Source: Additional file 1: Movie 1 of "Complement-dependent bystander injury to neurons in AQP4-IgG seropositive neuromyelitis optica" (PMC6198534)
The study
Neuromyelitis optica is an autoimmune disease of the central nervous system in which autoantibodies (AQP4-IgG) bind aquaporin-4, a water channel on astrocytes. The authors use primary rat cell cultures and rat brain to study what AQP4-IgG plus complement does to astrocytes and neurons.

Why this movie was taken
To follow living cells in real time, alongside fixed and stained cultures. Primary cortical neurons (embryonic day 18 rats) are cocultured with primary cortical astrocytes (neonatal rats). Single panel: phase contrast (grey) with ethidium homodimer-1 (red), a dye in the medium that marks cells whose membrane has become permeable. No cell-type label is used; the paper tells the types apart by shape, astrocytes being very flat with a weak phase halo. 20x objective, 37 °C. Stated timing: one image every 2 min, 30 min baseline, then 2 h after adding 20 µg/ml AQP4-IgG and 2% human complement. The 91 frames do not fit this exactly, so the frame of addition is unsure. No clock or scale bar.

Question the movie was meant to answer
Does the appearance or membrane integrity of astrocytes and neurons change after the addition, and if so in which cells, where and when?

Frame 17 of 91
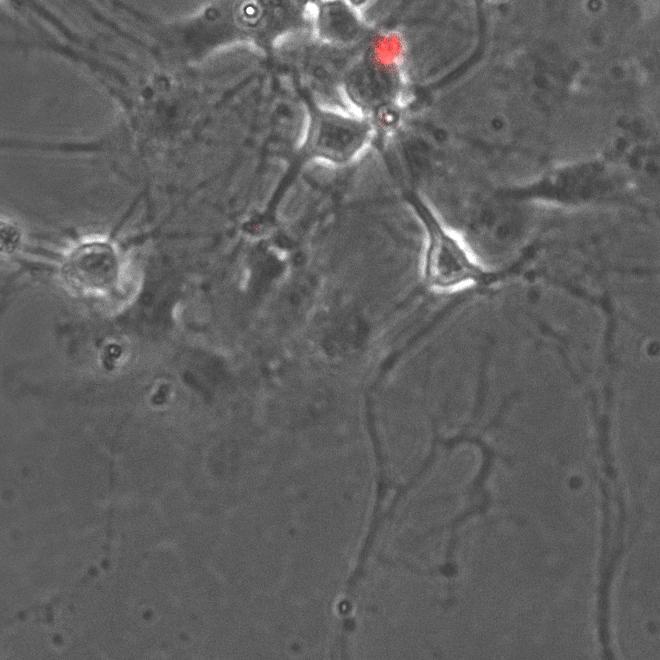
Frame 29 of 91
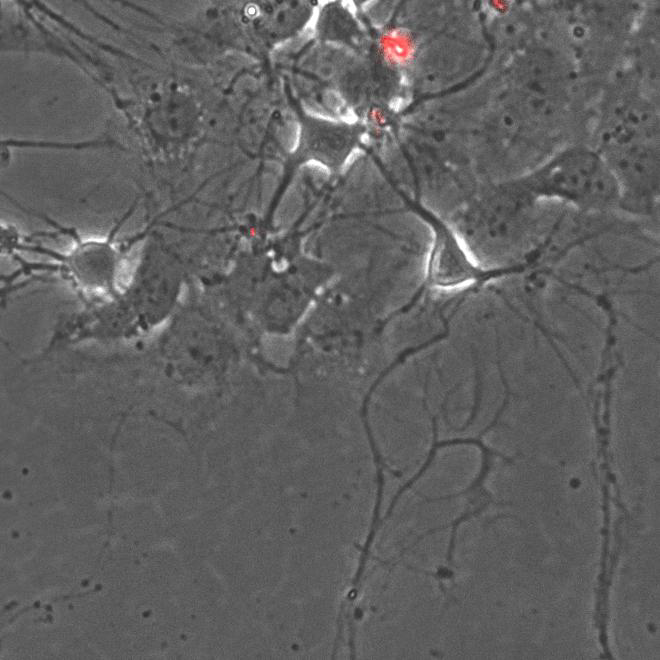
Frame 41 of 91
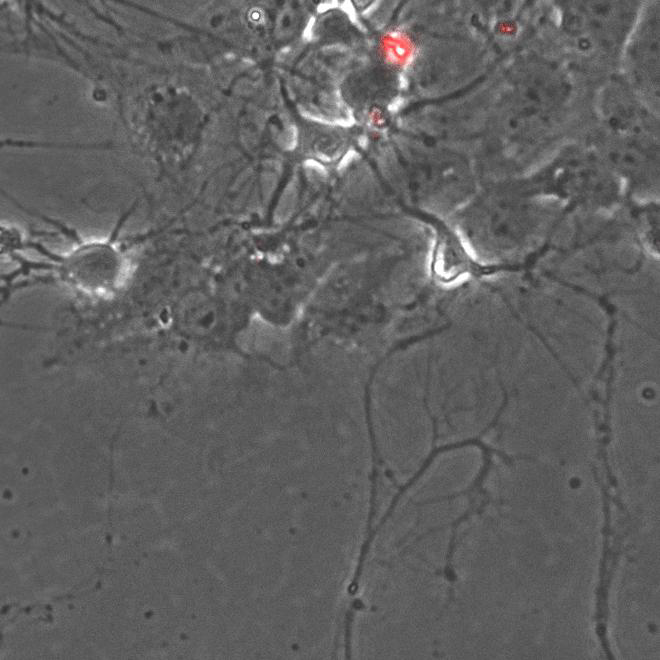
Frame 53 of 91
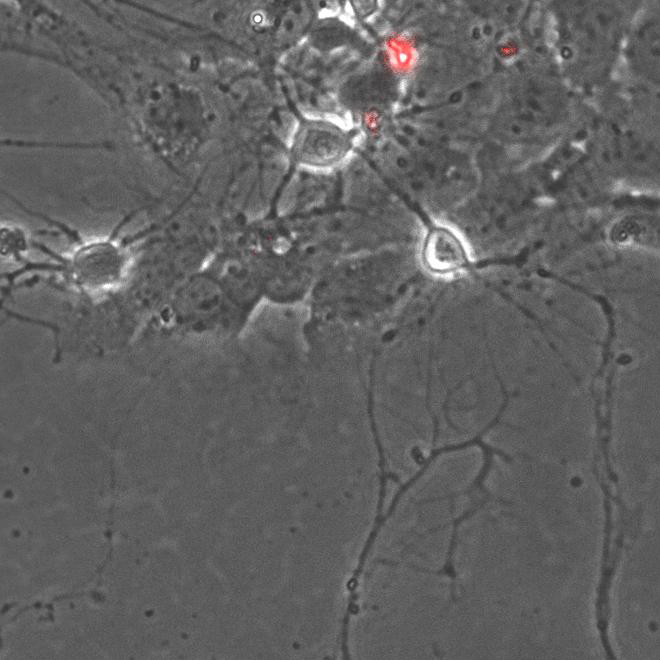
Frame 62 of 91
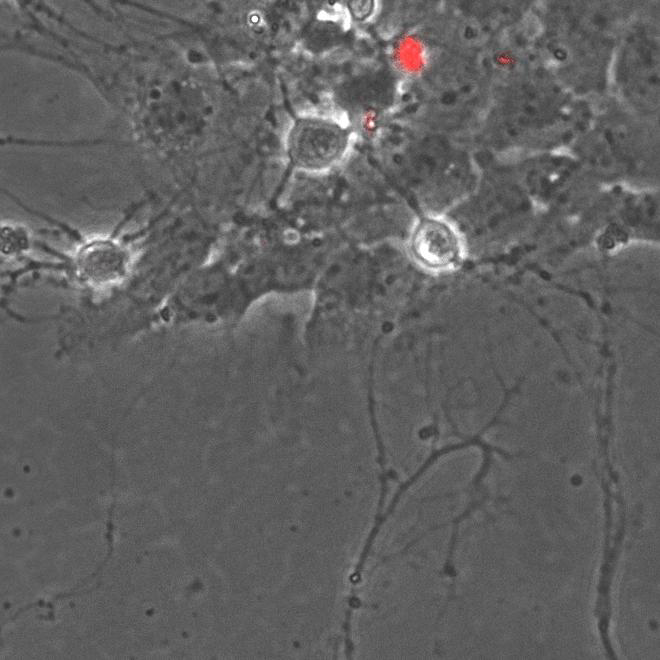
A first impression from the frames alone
The expected antibody targets swell first yet exclude the dye, while neighbouring neurons admit it. Seen: flat-cell nuclei turn wide and pale by frames 17-19, but visible ones stay dye-free to frame 91. The central and right-hand neurons become clearly dye-positive from about frames 67 and 78. Known: AQP4 is astrocytic and neurons should lack the antibody target. Inference: astrocytes may carry ion-conducting but repairable pores, helped by complement regulators or pore shedding, while poorly protected neurons receive bystander complement or respond to astrocyte failure. Direct attack by human complement on rat neurons is not excluded, and thin nuclei may stain too weakly to see.

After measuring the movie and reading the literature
Targeted astrocytes change first; two nearby neurons leak dye
After the antibody and complement are added, the flat astrocytes that carry the antibody's target change appearance almost at once but show no visible dead-cell dye, while two of four nearby neurons that lack the target fill with dye much later; the paper itself reports this pattern.

Aquaporin-4 antibody should attack astrocytes, not neurons. In this movie the astrocytes change first, yet the cells that visibly take up the dead-cell dye are two neurons. The pixels support that order, and the paper already reports it.

Frame 16 is completely defocused, and fifteen baseline frames fit the stated 30 min, so it is probably the addition (inference). Straight afterwards the dark nuclei of flat cells turn pale: in 5 of 5, contrast fell from 28-41 grey levels to 6-23, while the left neuron stayed at 26-29. Blurring the last baseline frame by a similar amount did not reproduce this. Focus did change, however, and blur is not true phase defocus. Widening is less certain. At frames 18-22 only 2 of 5 nuclei were clearly wider, and one that widened later (19 to 27-32 px half-radius) returned to 23.5 px. Swelling is therefore suggested, not shown.

The central neuron shows first dye at about frame 67 and reaches a red excess of 195. The right neuron is blank to frame 77, starts at 78 and reaches 158, having rounded by about 49-55. Of four neuron-like cells, these two stain clearly, one gains only a weak spot and one stays negative, so dye entry is not general even among neurons. None of ten flat-cell windows shows nuclear dye at frame 91, and no linked red object in frames 17-91 fills a flat nucleus. The red display is clipped at its lower end, so weak staining cannot be ruled out.

The best explanation is the paper's: complement is activated on astrocytes and its terminal complex also lands on nearby neurons. C1q is found only on astrocytes, C5b-9 on both; CD59 is on astrocytes with little on neurons. Killing is lost with C1q- or C6-depleted serum, an inhibitor, or AQP4-null astrocytes; pure neurons are spared, and a toxin that kills astrocytes spares neurons. None of these tests exists for the cells in the movie. Dye exclusion is not a rule for astrocytes: most stain in pure culture and near the needle in rat brain. CD59-null rat astrocytes are more sensitive, but repair and pore shedding, proposed by the first reader, are untested.

The paper says astrocytes rearranged, only a subset became fully permeable and adjacent neurons lysed; Fig. 2d shows it from this movie. What it leaves out, the speed of the pallor and its reversal in one nucleus, rests on one unlabelled movie with a focus disturbance at the critical frame. Interest is low.

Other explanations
1. Dye entered flat nuclei below display threshold: about 15-20%. For: clipped red, thin nuclei, changed focus. Against: neurons reach 158-195 while 0 of 10 flat windows show nuclear dye.

2. Early pallor is a focus or medium-change artefact: contributes; sole cause about 20%. For: sharpness and the empty-ground profile changed at the same frame; widening is inconsistent. Against: contrast fell 2.7-5.1 fold in four nuclei and 1.6 fold in TL, not in the neuron, and blur did not reproduce it; rearrangement continues later. Gaussian blur is not true phase defocus, and neurons are taller, so a focal shift is not excluded. Osmotic change from the added solution is also untested.

3. Direct attack by human complement on rat neurons: about 10%. For: it kills mouse neurons in monoculture (PMC5134246). Against: under 5% death in pure rat neurons; AQP4-null cocultures spared.

4. Death from astrocyte failure or glutamate: about 10%. Against: astrocyte toxin spared neurons over 75 min; MK801 did not stop neuron staining in rat brain.

5. Death from handling: low; control IgG about 10% dead neurons within 200 um against about 41% (Fig. 2b). With 2 dead neurons this movie alone cannot exclude it.

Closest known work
PMC6198534 (opened, source) is nearest: same movie, cells, order and bystander/CD59 explanation. Left as new: only the early nuclear pallor (5 of 5, focus not excluded) and recompaction in 1 nucleus.
PMC6621951 (opened, passages): same group; complement kills AQP4-null CHO cells within about 100 um, C1q only on AQP4 cells, C5b-9 on both; differs in that target cells there take the dye.
PMC5316191 (opened, passages): CD59-null rat astrocytes are more sensitive to AQP4-IgG and complement; no target-versus-neighbour imaging in the passages read.
PMC5134246 (opened, passages): human complement alone kills mouse neurons, less in mixed culture; astrocyte damage increases the loss; mouse, not rat.

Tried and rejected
Threshold segmentation of flat nuclei collapsed onto dark granules, so its areas were discarded. Radial profiles gave consistent pallor but inconsistent width: TL not wider at 18-22, R smaller at 28-32. Defocus as sole cause: not reproduced by Gaussian blur, but not excluded. A dark cell with faint red (mean 1.98, maximum 19) was checked as a possible dye-positive flat cell: it was haloed before addition and its red falls off from the central neuron, so it counts as a negative neuron-like cell. Seven searches found no closer report; they cover only open titles and abstracts.

